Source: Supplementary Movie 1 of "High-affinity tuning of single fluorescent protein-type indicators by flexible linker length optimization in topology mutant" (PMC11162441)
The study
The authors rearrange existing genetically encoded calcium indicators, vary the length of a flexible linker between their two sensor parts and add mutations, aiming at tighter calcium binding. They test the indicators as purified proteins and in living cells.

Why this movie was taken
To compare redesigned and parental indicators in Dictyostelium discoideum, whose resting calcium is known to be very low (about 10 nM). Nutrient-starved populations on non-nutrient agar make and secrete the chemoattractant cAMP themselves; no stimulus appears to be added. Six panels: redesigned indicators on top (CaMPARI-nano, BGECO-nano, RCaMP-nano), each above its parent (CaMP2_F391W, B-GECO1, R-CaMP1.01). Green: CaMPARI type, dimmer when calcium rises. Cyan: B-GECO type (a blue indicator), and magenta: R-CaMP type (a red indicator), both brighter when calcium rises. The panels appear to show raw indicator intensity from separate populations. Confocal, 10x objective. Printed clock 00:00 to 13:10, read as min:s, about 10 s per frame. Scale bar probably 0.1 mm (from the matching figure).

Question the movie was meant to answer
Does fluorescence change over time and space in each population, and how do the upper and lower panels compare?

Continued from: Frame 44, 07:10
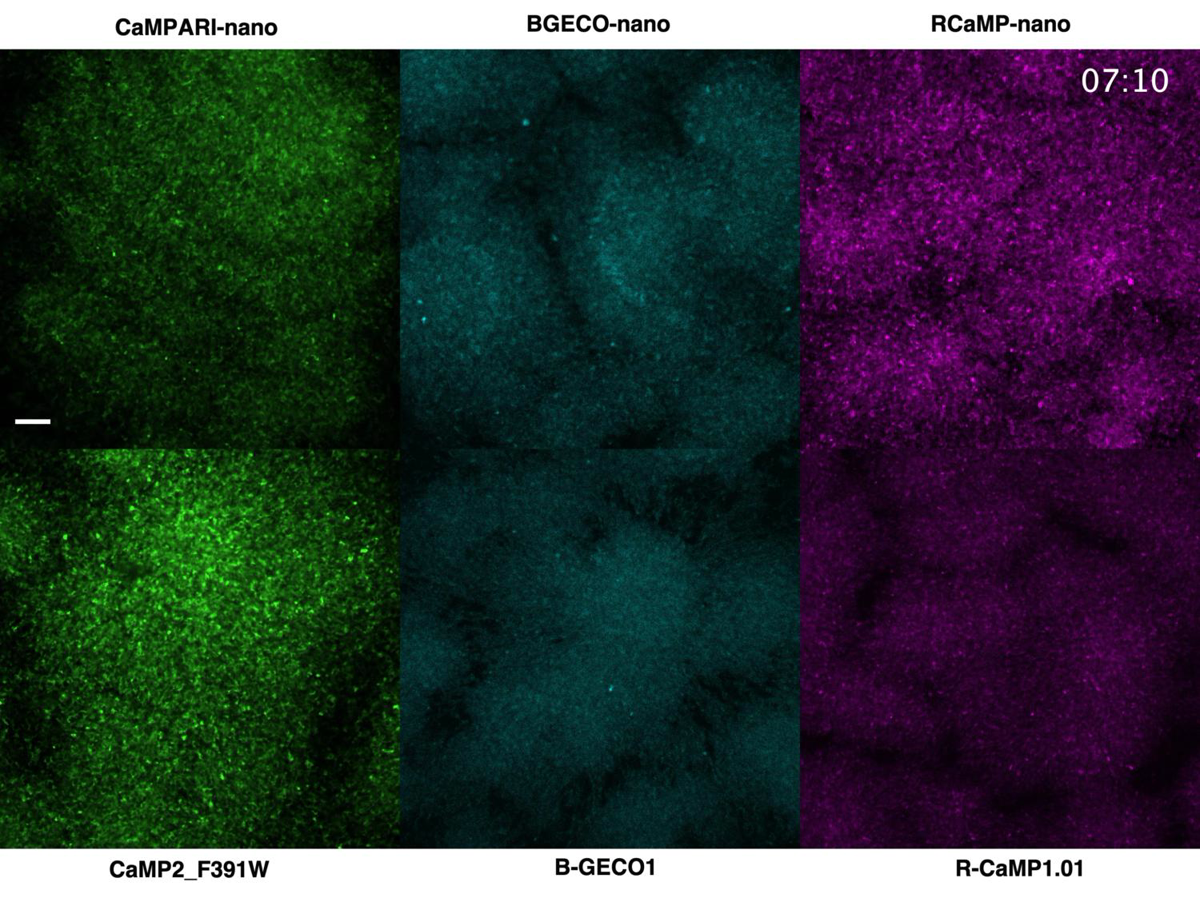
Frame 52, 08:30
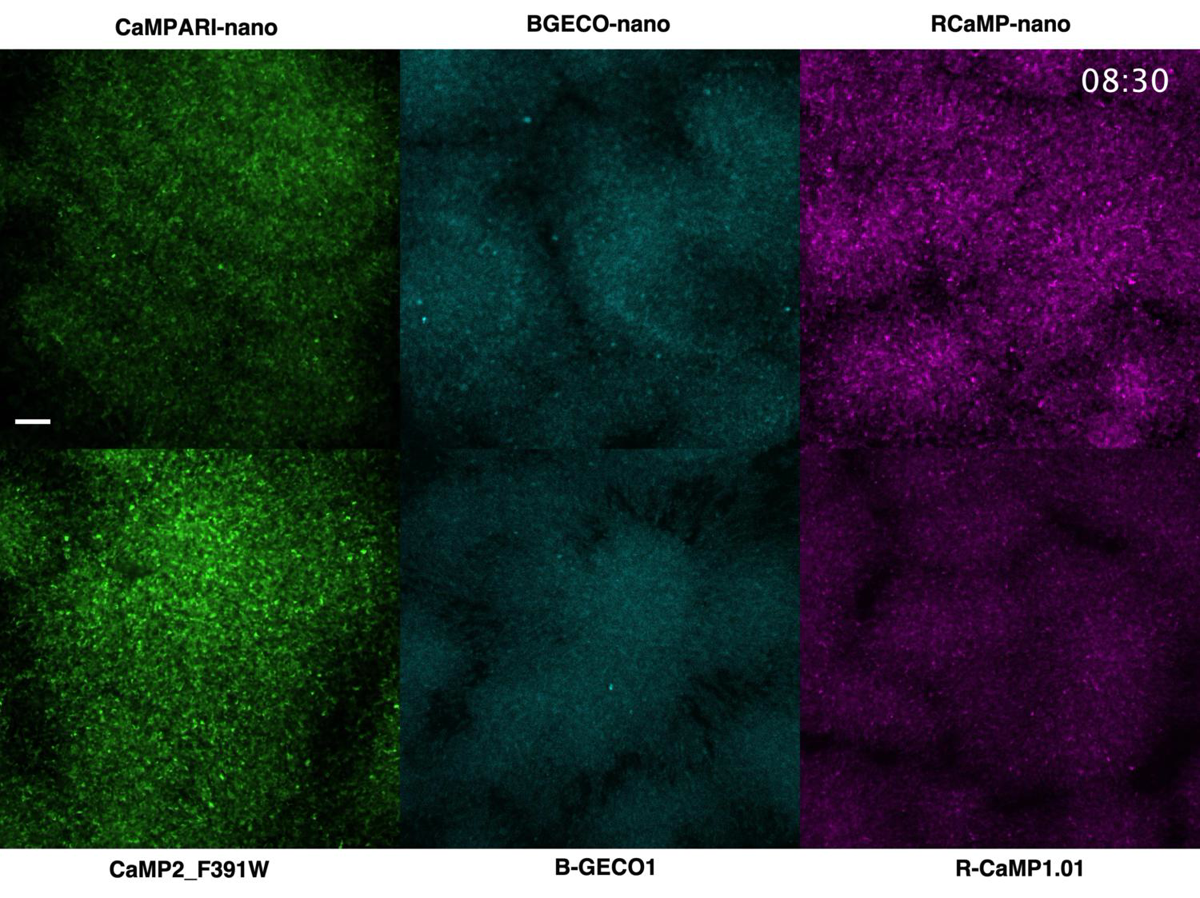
The second RCaMP-nano wave spreads from the group above the right-hand gap. Its cells peak at about 07:20 and then dim as a ring opens around them, incomplete on the side of the gap, whose edge advances at roughly 100 µm per minute. Crawling would carry a cell only about 10 µm in that time, so the first responders are probably recruiting neighbours through secreted cAMP before adapting. The lower right corner fires again toward 08:30, as it did near 04:00.

In BGECO-nano, the outer part of the central arm moves away to the left and lower right as a long arc, and the darker zone inside it holds cells that have probably cleared their calcium and are still refractory. A fresh inner arm curls near the core by about 08:00, so the spiral has started another turn. The left lobe's front is a wide faint rim.

CaMPARI-nano's dim arms pass steadily outward, each place being swept about every five minutes.

CaMP2_F391W's centre dims again at about 08:10, more than six and a half minutes after its last pulse, while the older weak ring is still travelling. B-GECO1 and R-CaMP1.01 show no clear front in this interval.

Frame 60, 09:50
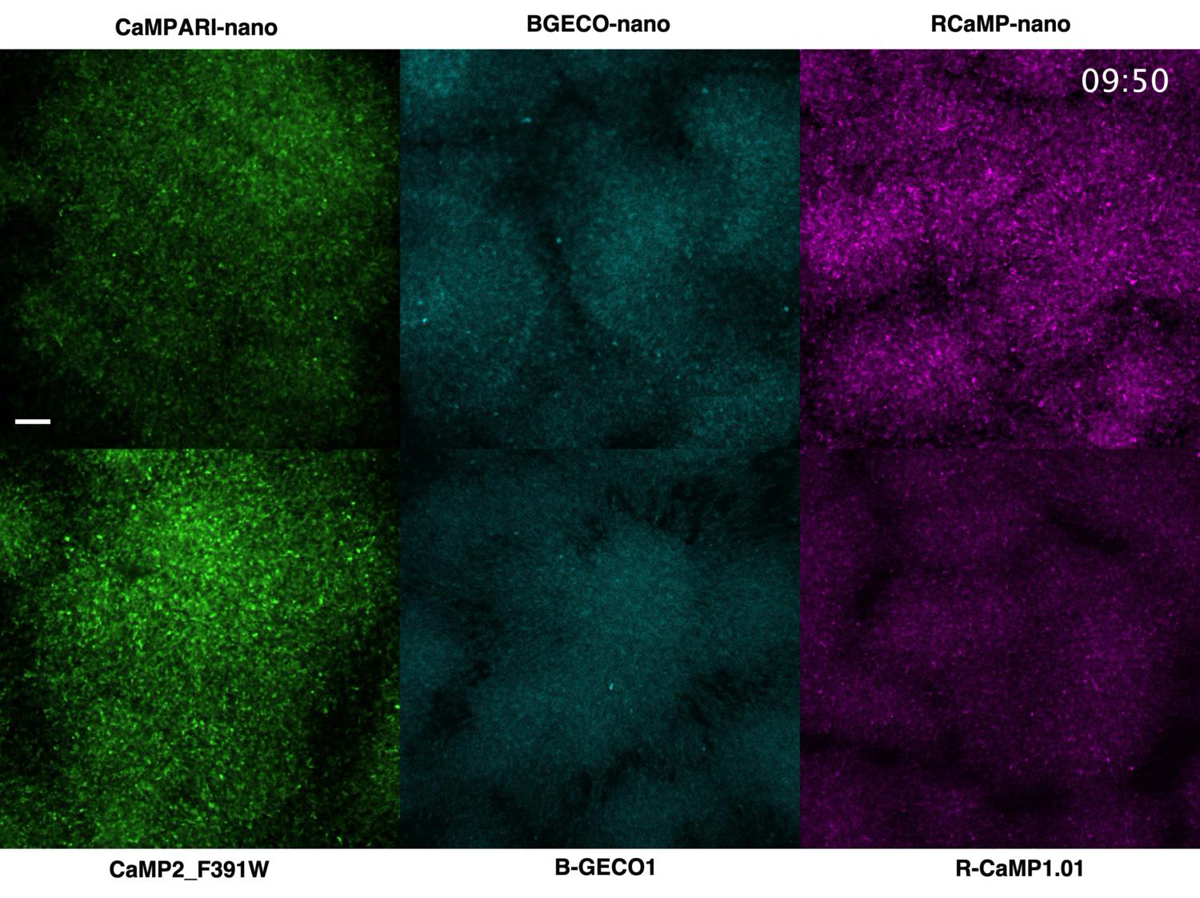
Cells are firing again after recovery in several places, as expected if they adapt to cAMP and then regain sensitivity. In RCaMP-nano, the left-middle edge peaks a second time at about 09:10 and grows into a strong patch with its own ring, four and a half minutes after its response at 04:40. The lower right group opens into a small ring, and the large ring from above the right-hand gap nears the centre.

In BGECO-nano, the thin arc in the upper-right lobe near 09:00 is the inner arm, in the position it held at about 02:20, so one turn takes roughly six and three-quarter minutes. The outer front and the left lobe's front approach each other and meet from about 09:30, as they did around 02:30. A new small hook appears in the left lobe at the same time.

CaMPARI-nano's dim arms continue outward. CaMP2_F391W's second central ring widens to about 160 µm, so this parent also reports repeated waves, only more weakly.

B-GECO1 and R-CaMP1.01 show no distinct front here. Cells in the RCaMP-nano lawn are also starting to gather: the cell-poor gaps now cover several times the area they did at the start.

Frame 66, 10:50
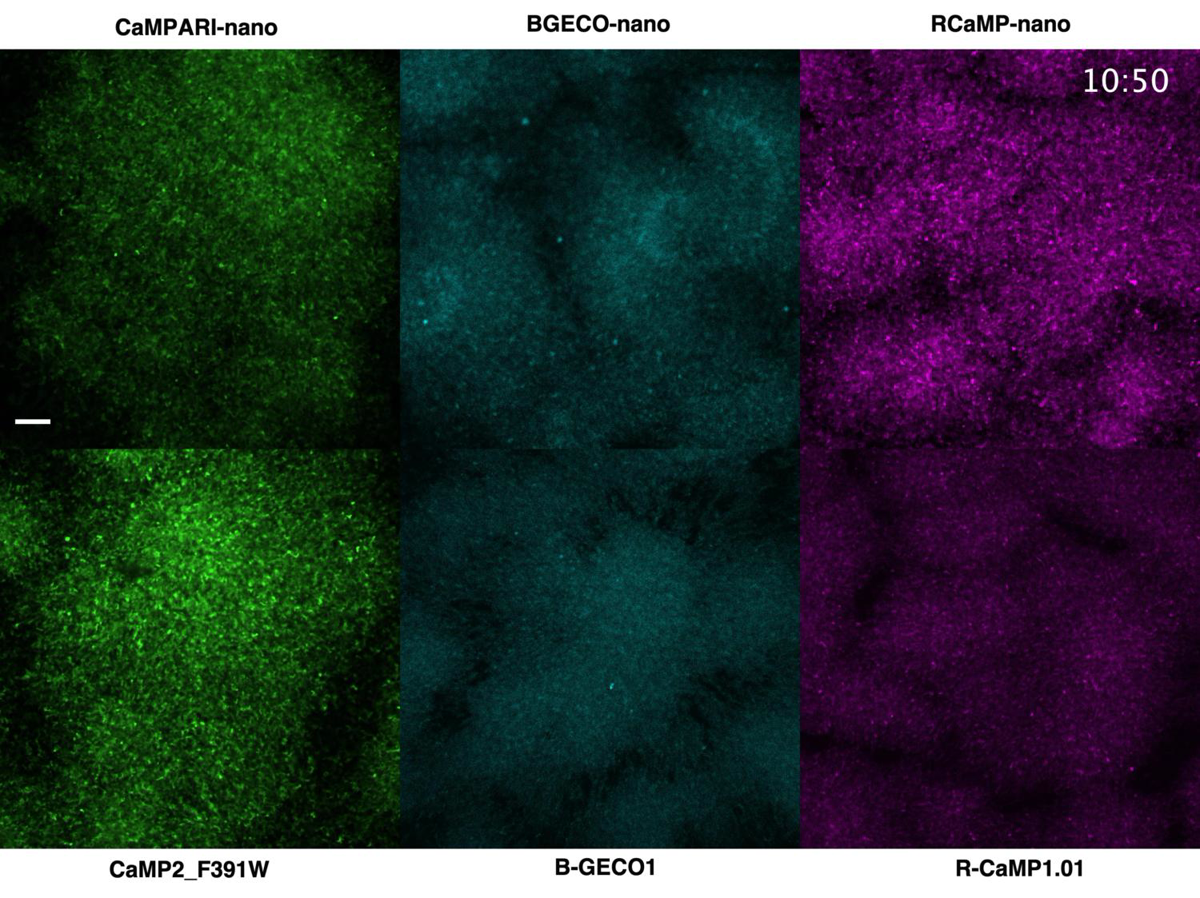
The waves in BGECO-nano cancel again where the two lobes' fronts meet, leaving shrinking bright patches between them, as at about 03:00 to 03:40. Each front runs into cells the other has just fired. The central hook and the arc in the upper-right lobe are again inner and outer parts of one rotating arm, so the two lobes light in quick succession because the same wave sweeps both. The left lobe's hook grows by 10:40, in the stage it reached near 04:10, which supports a turn of about six and a half minutes.

In RCaMP-nano, the left-middle patch merges with the large ring arriving from the right-hand source, and the front runs into the lower-left cluster, which brightens from about 10:20 and peaks near 11:00. The same handover happened toward 06:10, so a continuous front again links the groups.

CaMPARI-nano's dim arms keep moving outward at a similar spacing. CaMP2_F391W's weak second ring reaches about 200 µm.

B-GECO1 and R-CaMP1.01 show no clear front. B-GECO1 cells are nevertheless drawing inward toward the bright lobe, so this population is probably sensing cAMP even though its indicator reports little.

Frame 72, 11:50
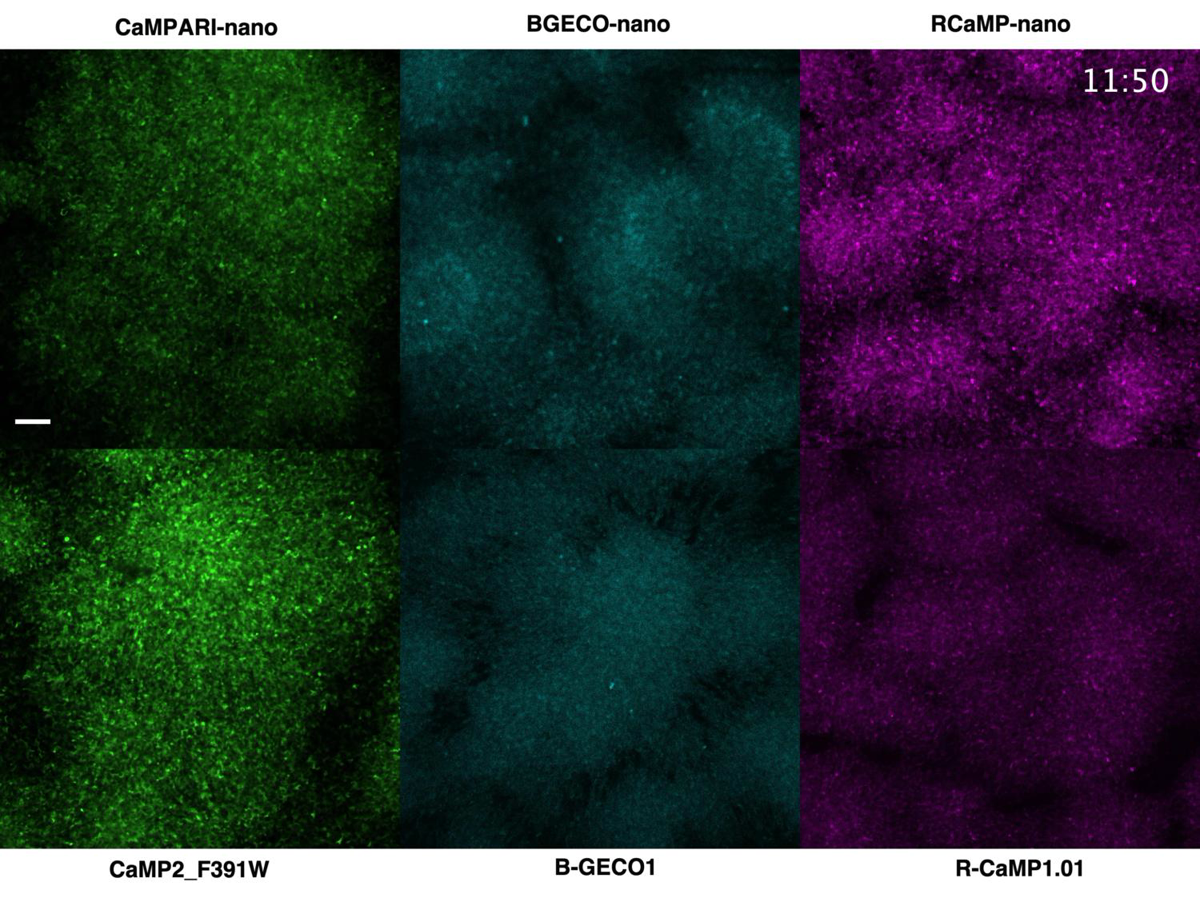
RCaMP-nano cells begin a third round of waves from the same source. The lower-left cluster peaks at about 11:00 as the second front reaches it, then dims; the group just above the right-hand gap brightens again from about 11:00 and opens into an incomplete ring by 11:50. That source fired near 01:40 and 07:20, so the interval has shortened from nearly six to under five minutes. In other work, waves become more frequent as aggregation begins (PMC10027319). A repeating source that recruits the rest of the lawn explains the repeated order better than independent firing.

In BGECO-nano, the left lobe's hook opens into a widening curved front, as it did at about 05:00 to 05:30, and the central arm winds on around its core while its outer part lights the upper-right lobe. The bright patches left where the fronts cancelled are fading.

CaMPARI-nano's dim arms continue outward, and CaMP2_F391W's weak ring reaches about 235 µm.

In B-GECO1, a faint disc of about one per cent returns in the bright lobe near 11:40, about six minutes after the last one, which makes a weak wave likelier than noise. R-CaMP1.01 shows no repeat.

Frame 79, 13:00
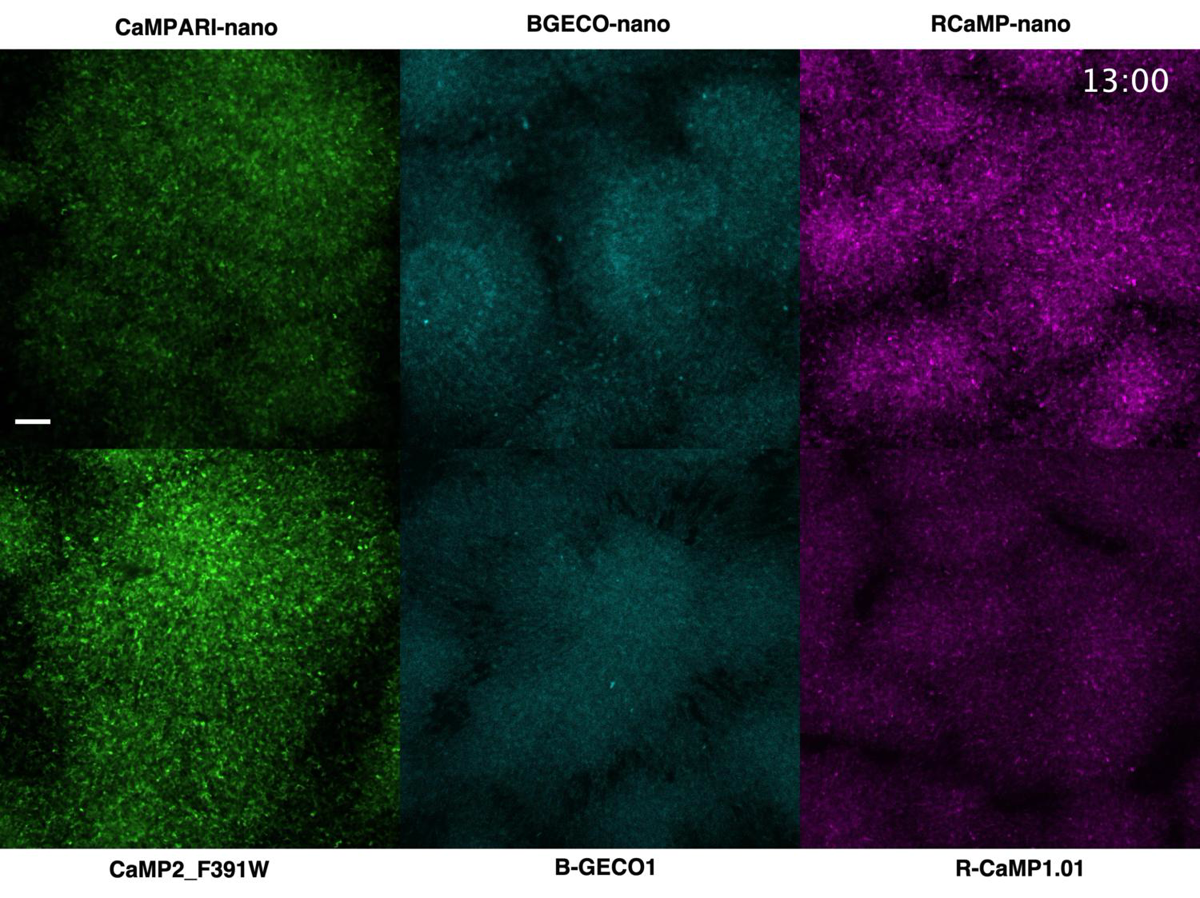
Calcium waves are spreading outward again from the sources that fired earlier. In RCaMP-nano, the ring above the right-hand gap widens from its peak near 12:00, repeating 07:30 to 08:30. The lower right group fires at about 12:40, some four minutes after its last response, and opens into its own small ring. The left-middle cells begin to brighten by 13:00. Successive intervals at the right-hand source and the lower right are each shorter than the one before, so the rhythm is probably quickening, although two or three cycles per site are few.

In BGECO-nano, the left lobe's curved front gains about 45 µm in 70 s, and the central arm broadens as it winds outward through the upper-right lobe. This matches the stage at about 06:00, so its rhythm stays near six and a half minutes.

CaMPARI-nano's dim arms are still moving outward, and CaMP2_F391W's weak second ring widens to about 270 µm.

B-GECO1's faint ring fades at the lobe's edge. R-CaMP1.01 is steady over more than two cycles of the others, which favours inadequate sensitivity, but its cells also move least, so this population may simply be signalling less.

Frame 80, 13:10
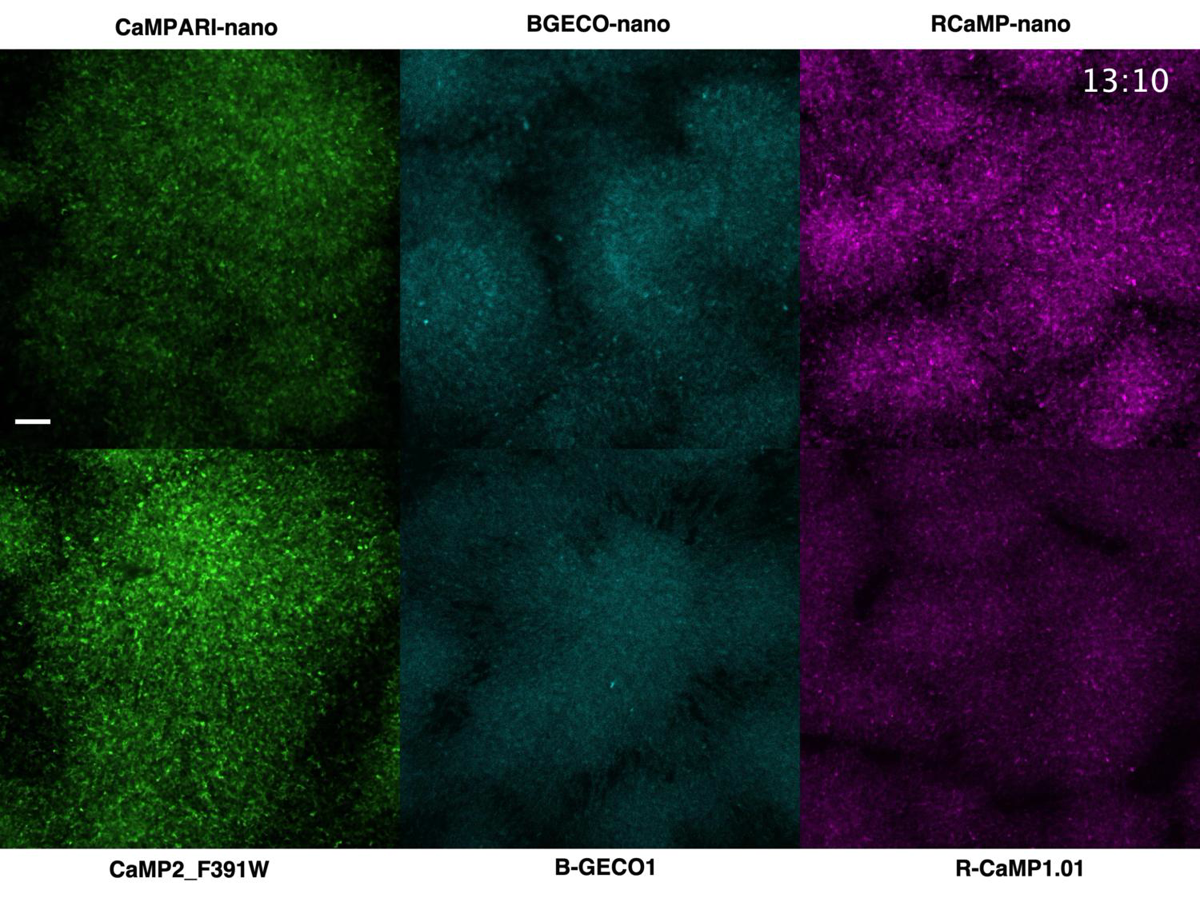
Calcium signalling is still under way as the movie ends, and these last 10 s add little. RCaMP-nano cells at the left-middle edge brighten slightly into a more compact patch, while the lower right ring stays bright. The left-middle group is probably entering a third response to cAMP, after those near 04:40 and 09:10, but its peak is not recorded. In BGECO-nano, the left lobe's front softens slightly as it widens.

No tight mounds or clear streams have formed, but gathering has begun: gaps in the RCaMP-nano lawn have grown from about 2 to 11 per cent of the area, leaving separate clusters, and the BGECO-nano lobes have drawn apart. Calcium is thus being coordinated while cells start to collect.

Nothing new appears in CaMPARI-nano or the parents over a single frame. Fine streaks beside the B-GECO1 gaps, already present at the start, are probably elongated, aligned cells. Cells in that population have drifted inward toward the bright lobe by about 1 µm per minute on average, so they are probably following cAMP even though their indicator barely reports calcium.

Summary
Starving *Dictyostelium* cells are known to relay secreted cAMP: each cell senses it, secretes more, briefly raises cytosolic calcium, then adapts. All three redesigned indicators show calcium waves consistent with this relay, although cAMP itself was not imaged. BGECO-nano shows a rotating spiral between the central and upper-right lobes and a second, probably rotating, wave in the left lobe. Their fronts meet and cancel between the lobes (about 02:30 to 03:30 and again from 09:30), and each turn takes about six and a half minutes. CaMPARI-nano shows a turning centre that sends out dim arms about 190 µm apart, roughly every five minutes, at about 37 µm per minute.

In RCaMP-nano, a source above the right-hand gap fires near 01:40, 07:20 and 12:00, each time opening a ring that spreads at about 85 to 100 µm per minute. The lower right (04:00) and left-middle (04:40) groups fire ahead of it, and the front then reaches the lower-left cluster (06:10); the order repeats at about 08:40, 09:10 and 11:00. These fronts outrun crawling cells, so signalling explains them better than migration. Cells did slowly gather: gaps in RCaMP-nano grew from about 2 to 11 per cent of the area, but no tight mounds or obvious streams formed.

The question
Largely answered. Fluorescence changes in time and space in all three upper panels, and each shows stronger waves than its parent. CaMPARI-nano dims by about 16 per cent as a wave passes, against about 6 per cent in CaMP2_F391W, which nevertheless shows clear outward dim rings (new ones from 01:30 and 08:10). BGECO-nano brightens by about 16 per cent; B-GECO1 shows at most a faint ring of 1 to 2 per cent near 05:40 to 06:40 and again near 11:40, which cell movement could partly cause. RCaMP-nano brightens by about 10 per cent; R-CaMP1.01 shows no travelling change above about 1 per cent.

Weak parental sensitivity is the likeliest explanation. Separate populations may still differ in developmental stage, expression or imaging settings, and raw intensity does not give calcium concentration. The doubt is greatest for R-CaMP1.01, whose cells also moved least.

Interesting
First, populations use different wave generators: spirals in BGECO-nano and CaMPARI-nano, a repeating point source in RCaMP-nano, and mainly rings in CaMP2_F391W. I am confident of the shapes, less so of the cause. Cell density or developmental stage may decide which appears; imaging all lines at matched density and time after starvation would test it.

Second, the RCaMP-nano rhythm quickens: the right-hand source's interval falls from about 5 min 40 s to 4 min 40 s, and the lower right group's from about 4 min 30 s to 4 min. In other work, waves become more frequent as aggregation begins (PMC10027319). Confidence is moderate, with two or three cycles per site; a longer recording would settle it.

Third, B-GECO1 cells drift inward toward their bright lobe at about 1 µm per minute, as fast as the BGECO-nano cells, and CaMP2_F391W cells at about half that. These parental populations are therefore probably responding to cAMP while their sensors under-report calcium. Co-expressing a parental and a nano sensor of different types in the same cells would test this directly.

